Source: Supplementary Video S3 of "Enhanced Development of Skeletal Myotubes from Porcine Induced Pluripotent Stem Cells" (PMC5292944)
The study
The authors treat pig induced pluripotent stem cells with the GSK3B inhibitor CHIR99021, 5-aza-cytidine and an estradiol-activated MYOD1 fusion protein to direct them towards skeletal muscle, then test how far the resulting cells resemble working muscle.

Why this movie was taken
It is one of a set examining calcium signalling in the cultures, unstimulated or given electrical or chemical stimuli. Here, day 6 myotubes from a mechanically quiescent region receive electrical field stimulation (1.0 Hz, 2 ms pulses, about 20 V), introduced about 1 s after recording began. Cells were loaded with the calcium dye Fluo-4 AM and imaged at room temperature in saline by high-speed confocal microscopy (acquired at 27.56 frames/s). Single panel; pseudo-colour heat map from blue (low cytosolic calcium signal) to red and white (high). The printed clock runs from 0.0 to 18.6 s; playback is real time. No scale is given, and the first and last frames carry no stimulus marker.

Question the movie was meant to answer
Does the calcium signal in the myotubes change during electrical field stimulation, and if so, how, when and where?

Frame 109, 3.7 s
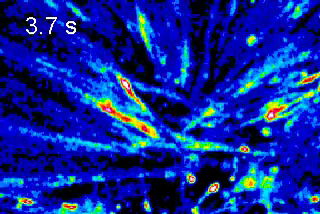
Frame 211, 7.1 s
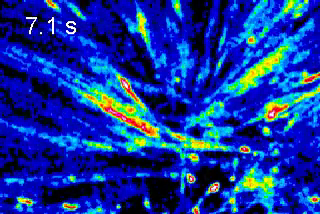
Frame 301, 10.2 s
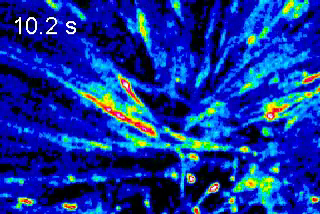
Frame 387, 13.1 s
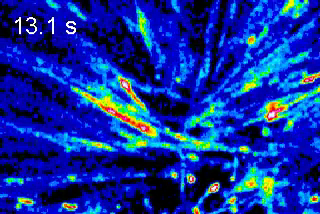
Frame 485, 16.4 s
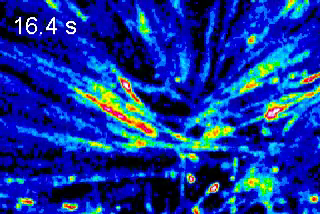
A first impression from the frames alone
A broad myotube has two seconds-long calcium elevations with different onsets, about 10 s apart, during steady pacing. Seen: it brightens along its length within about 0.2 s at 4.5-4.7 s, ahead of the 4.8 s beat, holds to about 6.1 s and is near rest by 9-10 s. It then climbs over more than a second from about 13.5 s, with small steps on beats, peaks near 15.0 s and fades. The thin myotube keeps following every beat. Established: a twitch-type transient is much shorter. Inference: this cell may release calcium regeneratively from a slowly reloaded store, with pulses loading it or bringing it to threshold rather than driving each release. Prolonged depolarisation with calcium entry is an alternative. Two episodes do not establish a period.

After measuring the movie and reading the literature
A paced muscle cell brightens slowly, off beat
In a field of lab-grown pig muscle cells shocked once a second, one broad cell shows two slow calcium rises, each seconds long and about ten seconds apart, the first beginning abruptly between shocks; why is untested, and many other patches also fail to follow every shock.

The cause of this event cannot be tested here: there is no pacing-off record of the same cell, no voltage image and no drug. What can be checked is the pattern, and it is real, in one cell and two episodes.

Field-wide calcium upstrokes begin at 2.72 s and repeat sixteen times, 1.009 s apart. A broad myotube right of the convergence point hardly changes at the first two. It then brightens abruptly, steepest at 4.55 s, and is almost at full height before the third pulse at 4.75 s. It stays high until about 6.2 s, falls to half height at 7.7 s and is near baseline by 10-12 s. It climbs again from about 13.5 s, three times less steeply, and peaks at 14.93 s. The episodes last 3.1 and 1.9 s at half height. Their maps correlate at 0.90 inside the first mask, and the field shifts by no more than 0.15 px, so one cell without motion is the likely reading.

Checks narrowed the claim. This cell shows clear steps on only 2 of 13 later beats, but it is not alone: of 38 automatic patches, 15 follow all 13 beats and 10 follow at most one. Patches are pieces of cells, so this is not a cell count. A suspected field-wide rise at 4.5 s is not supported, because off-beat rises outside the cell were no more frequent then than before other pulses. The paper's field average has the same high, low, high baseline, even with this cell removed.

The mechanism remains open. Repeated calcium events do occur here without electrical pulses, and immature human myotubes clear calcium slowly (PMC4545874). But in the spontaneous movie only 1 of 98 events lasted 1.9 s or more and none lasted 3.1 s; with acetylcholine it was 7 of 114. A typical spontaneous event therefore fits poorly. Both clear beat steps lie in the second climb, which suggests that the pulses may contribute there. Prolonged store release in an immature myotube is my best guess, at about 40%; prolonged depolarisation and a delayed pulse effect are close behind.

The source paper describes the raised calcium and 1 Hz response, but not this cell. What is left as new is a single-cell description, of modest interest. Recording the same cell for minutes with the stimulator off and on is the deciding test.

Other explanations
Shares are judgements.
1. Prolonged depolarisation, calcium entry or a fused burst of action potentials (about 25%). For: flat top 4.7-6.2 s and no resolved wave; action potentials up to 200 ms in similar cells. Against or untested: no voltage record; the paper's calcium-free result (n = 2, not shown) concerns electrically induced transients, not this episode.
2. A delayed or cumulative effect of the pulses (about 20%). For: episode 1 follows pulse 2 by about 0.8 s; episode 2 steps on 2 beats and is steepest on one. Against: no abrupt, full-size rise after the other pulses; episode 1 rises abruptly off beat.
3. Input from neighbours, by coupling or a released messenger (about 10%). Against: no excess of off-beat rises elsewhere at 4.5 s (413 px, range 220-542); not excluded for a direct neighbour.
4. Two overlapping cells (about 4%): map correlation 0.90, but Dice 0.53 and no raw data.
5. Motion, focus or colour artefact (about 1%): shift at most 0.15 px.

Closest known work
Nearest: PMC5292944 (opened, source): same movie and field average, asynchronous spontaneous oscillations, raised calcium during pacing. Left as new: only the single-cell description of two slow episodes, one starting off beat, and the count of patches that do not follow.
PMC4545874 (opened at passages): human myotubes clear calcium about six times more slowly than fibres; evoked by trains; no self-timed episodes in the passages read.
PMC4672046 (opened at passages): pluripotent-derived myotubes, spontaneous and evoked action potentials up to 200 ms, mixed maturity; no 1 Hz pacing with slow episodes in the passages read.
PMC4827232 (opened at passages): slow IP3-dependent transients peak 60-100 s after depolarisation, mostly nuclear; far slower.
PMC4168228 (opened at passages): oscillations about every 30 s in GTP-treated myoblasts; different stimulus and stage.
PMC5593883 and PMC8097894 (opened at passages): evoked myotube transients; no matching cell found.
The search covered open-access titles and abstracts only.

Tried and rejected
Uniqueness of the non-following cell: rejected, 10 of 38 patches exceed control on at most 1 of 13 beats. Field-wide coordinated rise at 4.5 s: not supported; the earlier co-rising list was selected for that time, and the count in a check was contaminated near pulses. Typical spontaneous event: weakened, 1 of 98 as long. Travelling wave: suggested by eye but not resolved. Outer-to-inner spread in episode 2: suggested in a map, no consistent direction. Motion: at most 0.15 px. Two cells: unlikely, correlation 0.90, though Dice is 0.53. My first region was off axis and was redrawn. The extrapolated step at 4.75 s (-28) is meaningless because the signal was already rising steeply.

